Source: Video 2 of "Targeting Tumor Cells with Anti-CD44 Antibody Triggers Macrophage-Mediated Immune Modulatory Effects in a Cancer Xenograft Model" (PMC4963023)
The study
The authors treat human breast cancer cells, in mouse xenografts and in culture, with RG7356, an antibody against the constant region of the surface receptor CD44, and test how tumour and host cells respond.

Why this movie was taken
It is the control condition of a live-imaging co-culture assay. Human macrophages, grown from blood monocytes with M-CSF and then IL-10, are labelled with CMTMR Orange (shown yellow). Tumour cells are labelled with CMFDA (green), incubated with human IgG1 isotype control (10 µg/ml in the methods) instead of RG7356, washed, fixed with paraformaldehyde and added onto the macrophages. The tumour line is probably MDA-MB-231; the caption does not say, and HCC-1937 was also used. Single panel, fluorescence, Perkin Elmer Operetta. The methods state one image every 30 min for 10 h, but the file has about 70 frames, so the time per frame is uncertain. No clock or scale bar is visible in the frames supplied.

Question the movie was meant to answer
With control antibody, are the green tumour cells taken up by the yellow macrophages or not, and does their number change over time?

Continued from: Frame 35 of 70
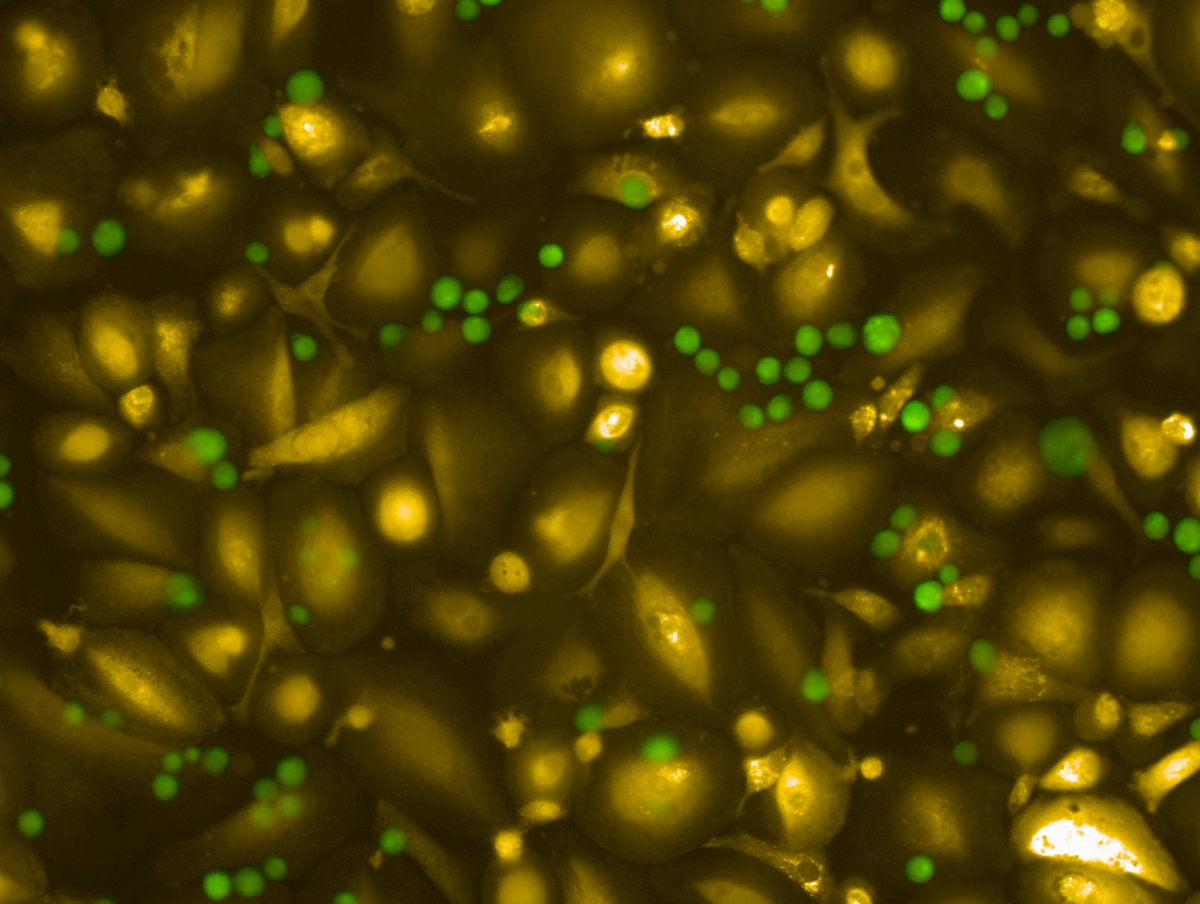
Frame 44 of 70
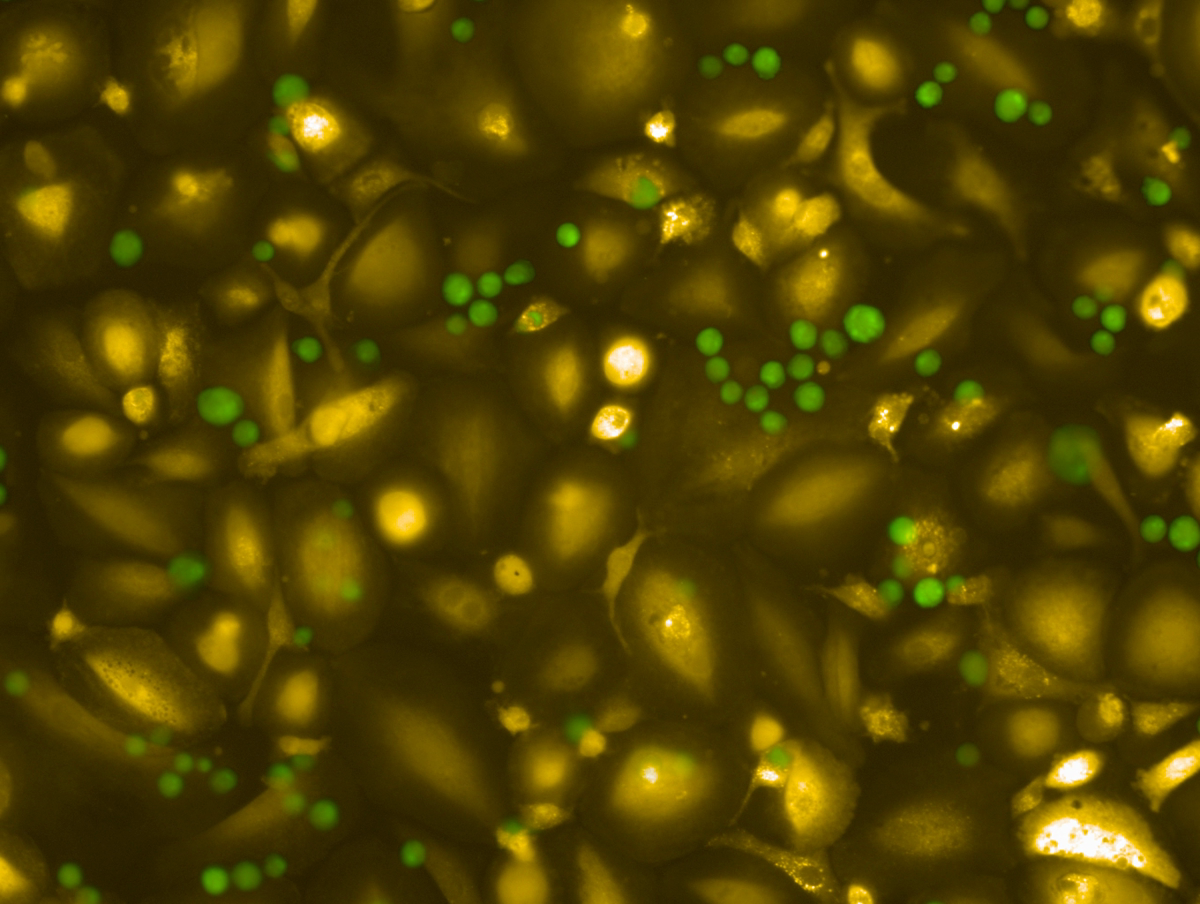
Macrophages continue sporadic background uptake while most fixed tumour cells are only touched or displaced. The granular macrophage completes its second meal: the tumour cell lies in a sharp, CMTMR-rimmed pocket at frame 36, and its CMFDA and the dark pocket fade over the next few frames, leaving a CMTMR-bright disc. In the small macrophage that surrounded its target, the CMFDA-labelled cell becomes smaller and patchy among CMTMR-bright granules, supporting engulfment and slow processing. A bright tumour cell leaves a spindle-shaped macrophage and reaches a small, spiky macrophage beside a bright broad one; by frames 40-41 it lies dim within the spiky cell's outline, a probable capture.

Over the large domed macrophage nearby, tumour cells fade, brighten and fade again as they shift about. That reversibility points to focus or covering, not digestion.

Another tumour cell crosses to the granular macrophage but stays bright at its edge, having arrived by drift or along an unseen thin process. A spindle-shaped macrophage abruptly retracts its long upper process, consistent with adhesion release and actomyosin contraction.

The central chain rearranges but keeps all eleven tumour cells. Others enter or leave the field, so raw counts cannot measure clearance.

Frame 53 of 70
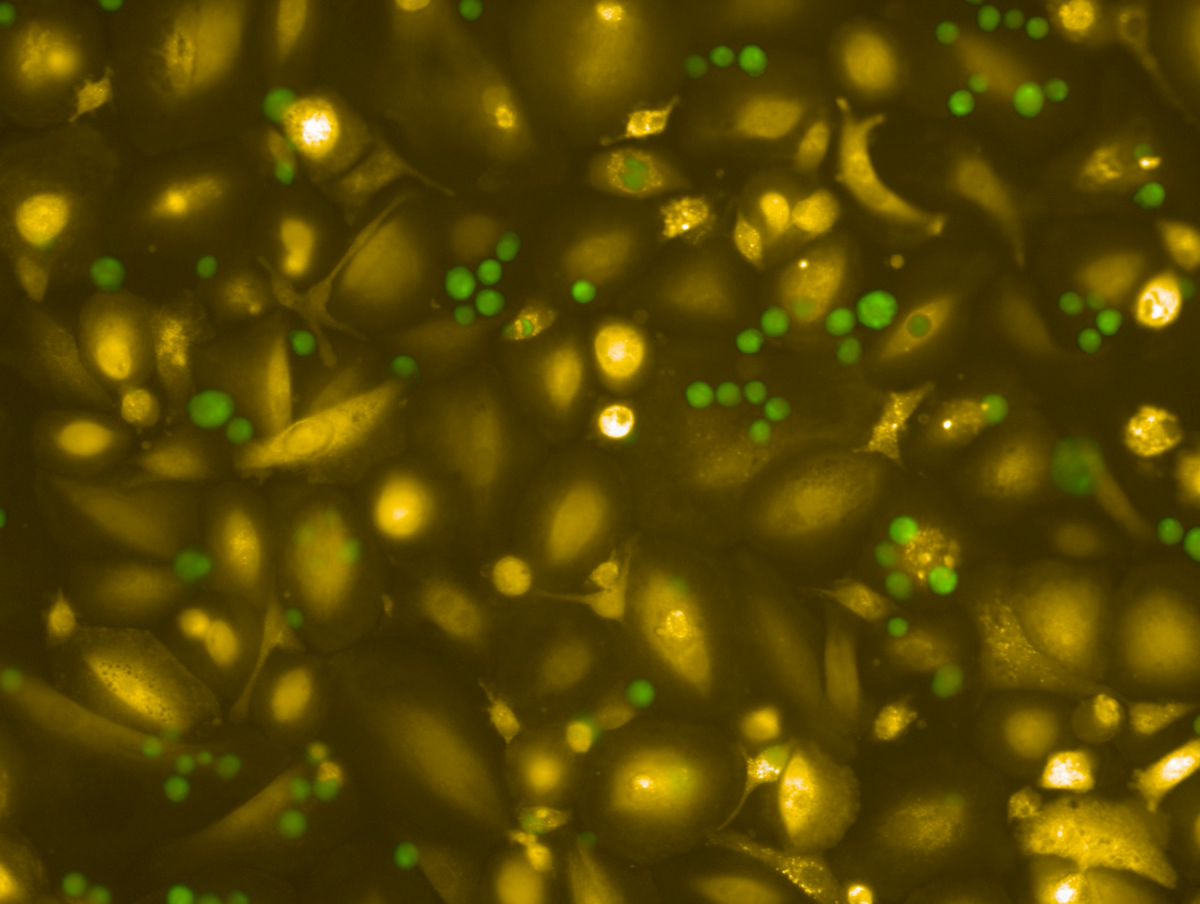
Macrophages continue isolated background uptake, and this interval gives a clearer case. The spindle-shaped macrophage beside the central chain first has a tumour cell outside its margin, then within a frame, 47 to 48, holds it as a disc with a sharp CMTMR-labelled rim, where it stays and slowly dims. Rapid transfer, displaced cytoplasm and persistence fit actin-driven phagocytosis, perhaps with early acidification. In the macrophage that has held a rimmed tumour cell for many frames, that cell moves from the edge to the centre and its outline becomes irregular and patchy, as if the corpse were breaking up. The small macrophage still retains its patchy remnant, so processing there is slow. The small spiky macrophage keeps its tumour cell pressed at one flank inside a thin rim; closure is not certain.

The central chain splits into two groups, and one of its eleven tumour cells fades as it moves onto the rounded macrophage above: capture or covering remain possible. Traction from that macrophage could have helped break the chain. The lower stacked macrophage hides its tumour cell again, which is not evidence of digestion.

A very bright, vacuolated macrophage spreads and dims, probably because flattening thins its dye-filled cytoplasm. A spindle-shaped macrophage shortens, then extends a process sideways, repolarising. Most tumour cells remain bright and outside.

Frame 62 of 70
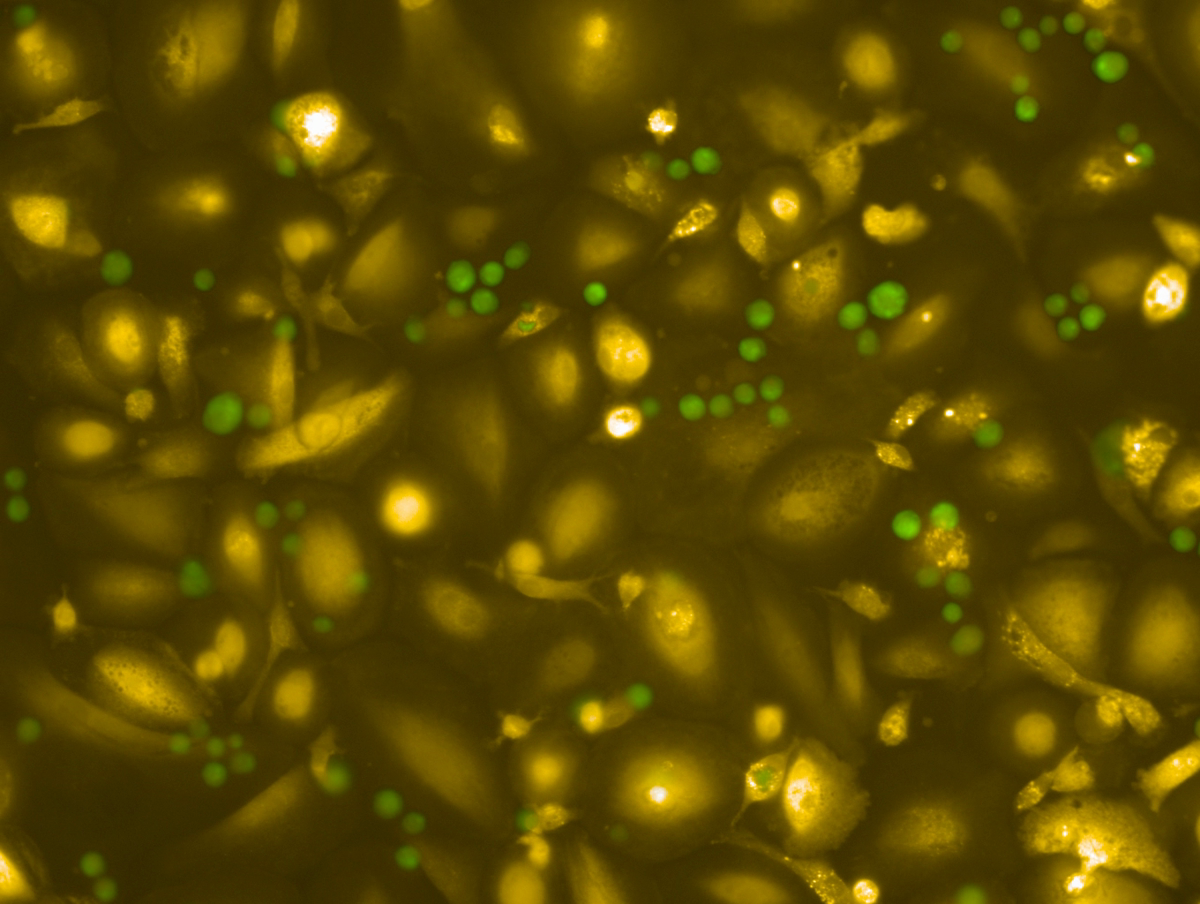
Several macrophages now process captured tumour cells from engulfment to a shrunken phagosome. In the spindle-shaped macrophage beside the chain, the rimmed disc loses most of its CMFDA in one frame, 53 to 54 (51 to 11 units), while CMTMR in the pocket rises from about half the level of the surrounding cytoplasm to match it. The pocket then contracts to a spot about 1.6 times brighter than the cytoplasm by frame 60. This repeats the rounded macrophage's first meal and suggests acid quenching as lysosomes fuse, the main driver of phagosome maturation (PMC7946854), though neither pH nor lysosomes are labelled. Bright neighbours outside argue against bleaching.

The rounded macrophage has engulfed the fading chain member: it becomes a sharp dim disc in displaced cytoplasm, then dwindles to a faint remnant. The macrophage whose rimmed cell had become patchy loses it at last by frame 57, about 26 frames after the rim first formed, against six in the spindle-shaped one. The small macrophage still holds its remnant, so speed differs widely.

The spiky small macrophage shifts the tumour cell at its flank into a central rimmed pocket, strengthening that capture. A curved macrophage retracts into a compact, bean-shaped body, probably by actomyosin contraction. The lower stacked macrophage exposes its hidden cell again, and most tumour cells remain outside.

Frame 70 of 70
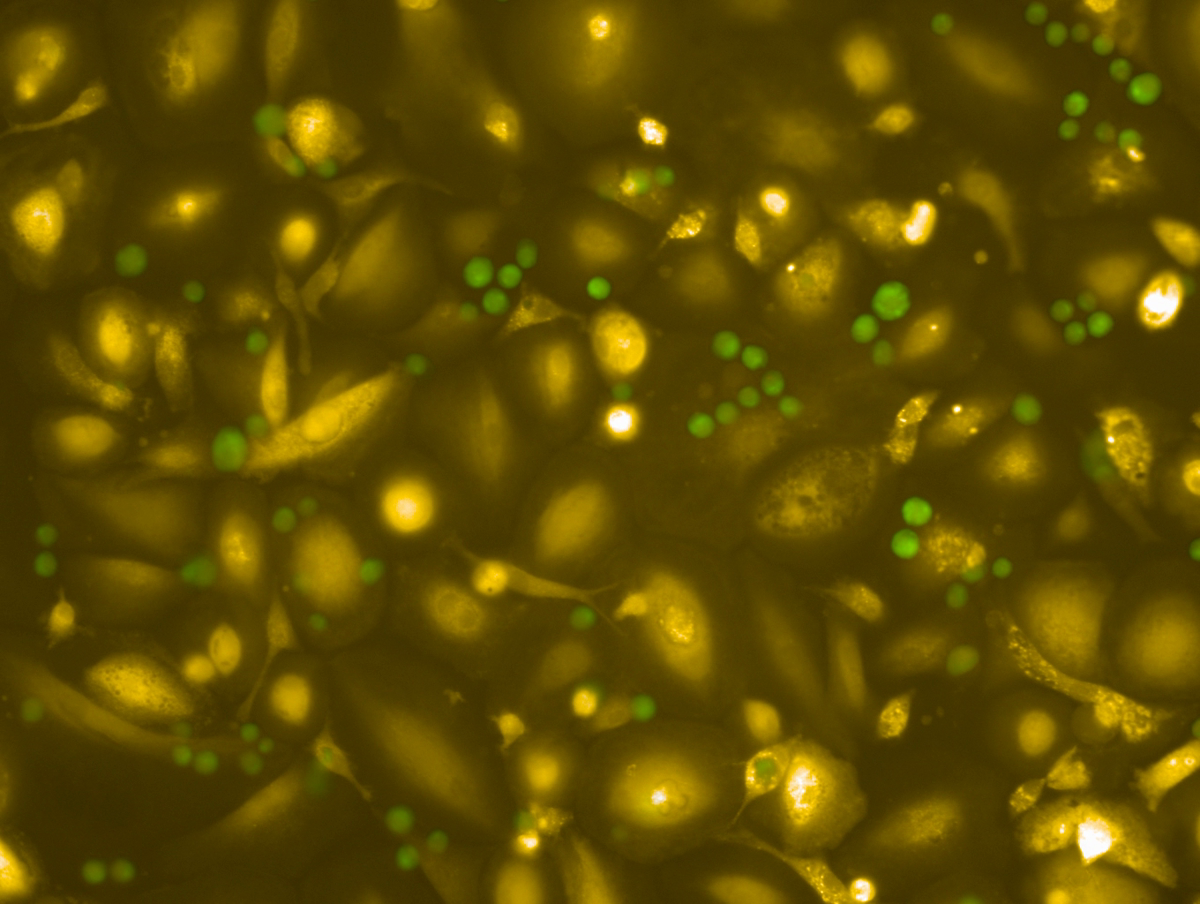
The macrophages end the movie still digesting a few fixed tumour cells and leaving most untouched, so control antibody permits sporadic background uptake but no mass clearance. The small macrophage finally loses its patchy CMFDA remnant, which fades from about frame 66 before the cell spreads into a triangle with thin processes. Digestion probably completed slowly there, although flattening could dilute a last trace. The spiky small macrophage keeps its rimmed tumour cell, supporting that capture, and the rounded macrophage keeps a faint remnant.

Two tumour cells beside the upper granular macrophage swing onto its body and dim, a late candidate for uptake. The stacked macrophages' tumour cell only shifts round into the space between them, so it remains outside. One giant tumour cell, over twice the usual diameter, is partly covered by a bright, vacuolated macrophage but not enclosed; its size may hinder uptake. A very bright macrophage abruptly spreads and dims, exposing tumour cells at its margin.

A large macrophage develops coarser dye-excluding vacuoles, perhaps fusing macropinosomes. Of the central group's eleven tumour cells, ten are still outside and only the one inside the rounded macrophage is missing. Detectable tumour cells are down by about a quarter from the start, roughly 107 to 78, but field-edge crossing, covering and general CMFDA fading contribute, so this overstates clearance by phagocytosis.

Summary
M-CSF/IL-10 macrophages continually probe fixed tumour cells that cannot move or respond. Most contacts are reversible: tumour cells lie over or beside macrophages, are nudged along, and stay outside. A minority are probably phagocytosed: I count about a dozen captures by some ten macrophages. Four occur by frame 6 (rounded, granular, elongated and field-edge macrophages), two more by frame 22 (a speckled and a broad macrophage), then a small macrophage and an upper granular one by 35, a spiky one by 40 and a spindle-shaped one at 48. The granular and rounded macrophages each feed twice. The typical sequence is a CMTMR-rimmed pocket, sudden loss of CMFDA as CMTMR enters the pocket, then shrinkage to a CMTMR-bright spot. Acid quenching and digestion probably explain it. Other dimmed cells reappeared and were only covered or out of focus. Macrophages keep spreading, retracting and repolarising throughout. Frame interval is uncertain, so I give no hours.

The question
With control antibody, most tumour cells are not taken up, but about one in ten probably is. Detectable tumour cells fall from about 107 (frame 1) to 97 (10), 89 (40) and 78 (70). This exceeds the captures seen, because cells cross the field edge, overlap, and fade: even free cells in the central group lose nearly half their CMFDA signal. Ten of that group's eleven are still outside at the end, and the other is inside the rounded macrophage. In the paper's companion anti-CD44 movie, the same count falls from about 73 to 23, and single macrophages hold several tumour cells by frames 8-20, so control uptake is clearly the lower. That is one field each. A flat projection cannot prove sealing.

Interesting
1. Uptake is uneven: a few macrophages capture cells, two of them twice, while neighbours in contact do not. Receptor level or polarisation may differ, or contact may be chance. M-CSF plus IL-10 gives human macrophages high MerTK, CD163 and CD16 (PMC4429687), so efferocytic or Fc receptors are candidates. The pattern is moderately certain, its cause unknown. Track individual macrophages, then stain for MerTK, CD163, MARCO and Fcγ receptors; block each.

2. Processing speed differs. In the rounded, field-edge, broad and spindle-shaped macrophages, CMFDA disappears within about three to six frames of a clear rim; the upper granular one takes about 26 and the small one over 30. Acidification or protease activity may differ, or target size. Confidence is moderate, from few events. Load tumour cells with pHrodo plus a pH-insensitive dye, image confocally, and add bafilomycin, which prevents quenching of an acid-sensitive reporter in engulfed corpses (PMC11024195).

3. CMFDA loss and CMTMR entry coincide. Measured in two macrophages, CMFDA drops five- to eightfold in one frame while CMTMR in the pocket rises to the cytoplasmic level, then exceeds it as the pocket shrinks. Lysosomes carrying CMTMR-labelled protein may fuse as the phagosome acidifies, or the corpse may collapse and leave dye-rich membrane. The timing is well supported, the cause a guess. Use LAMP1 and dextran labels, PIKfyve inhibition, and macrophage-only controls.

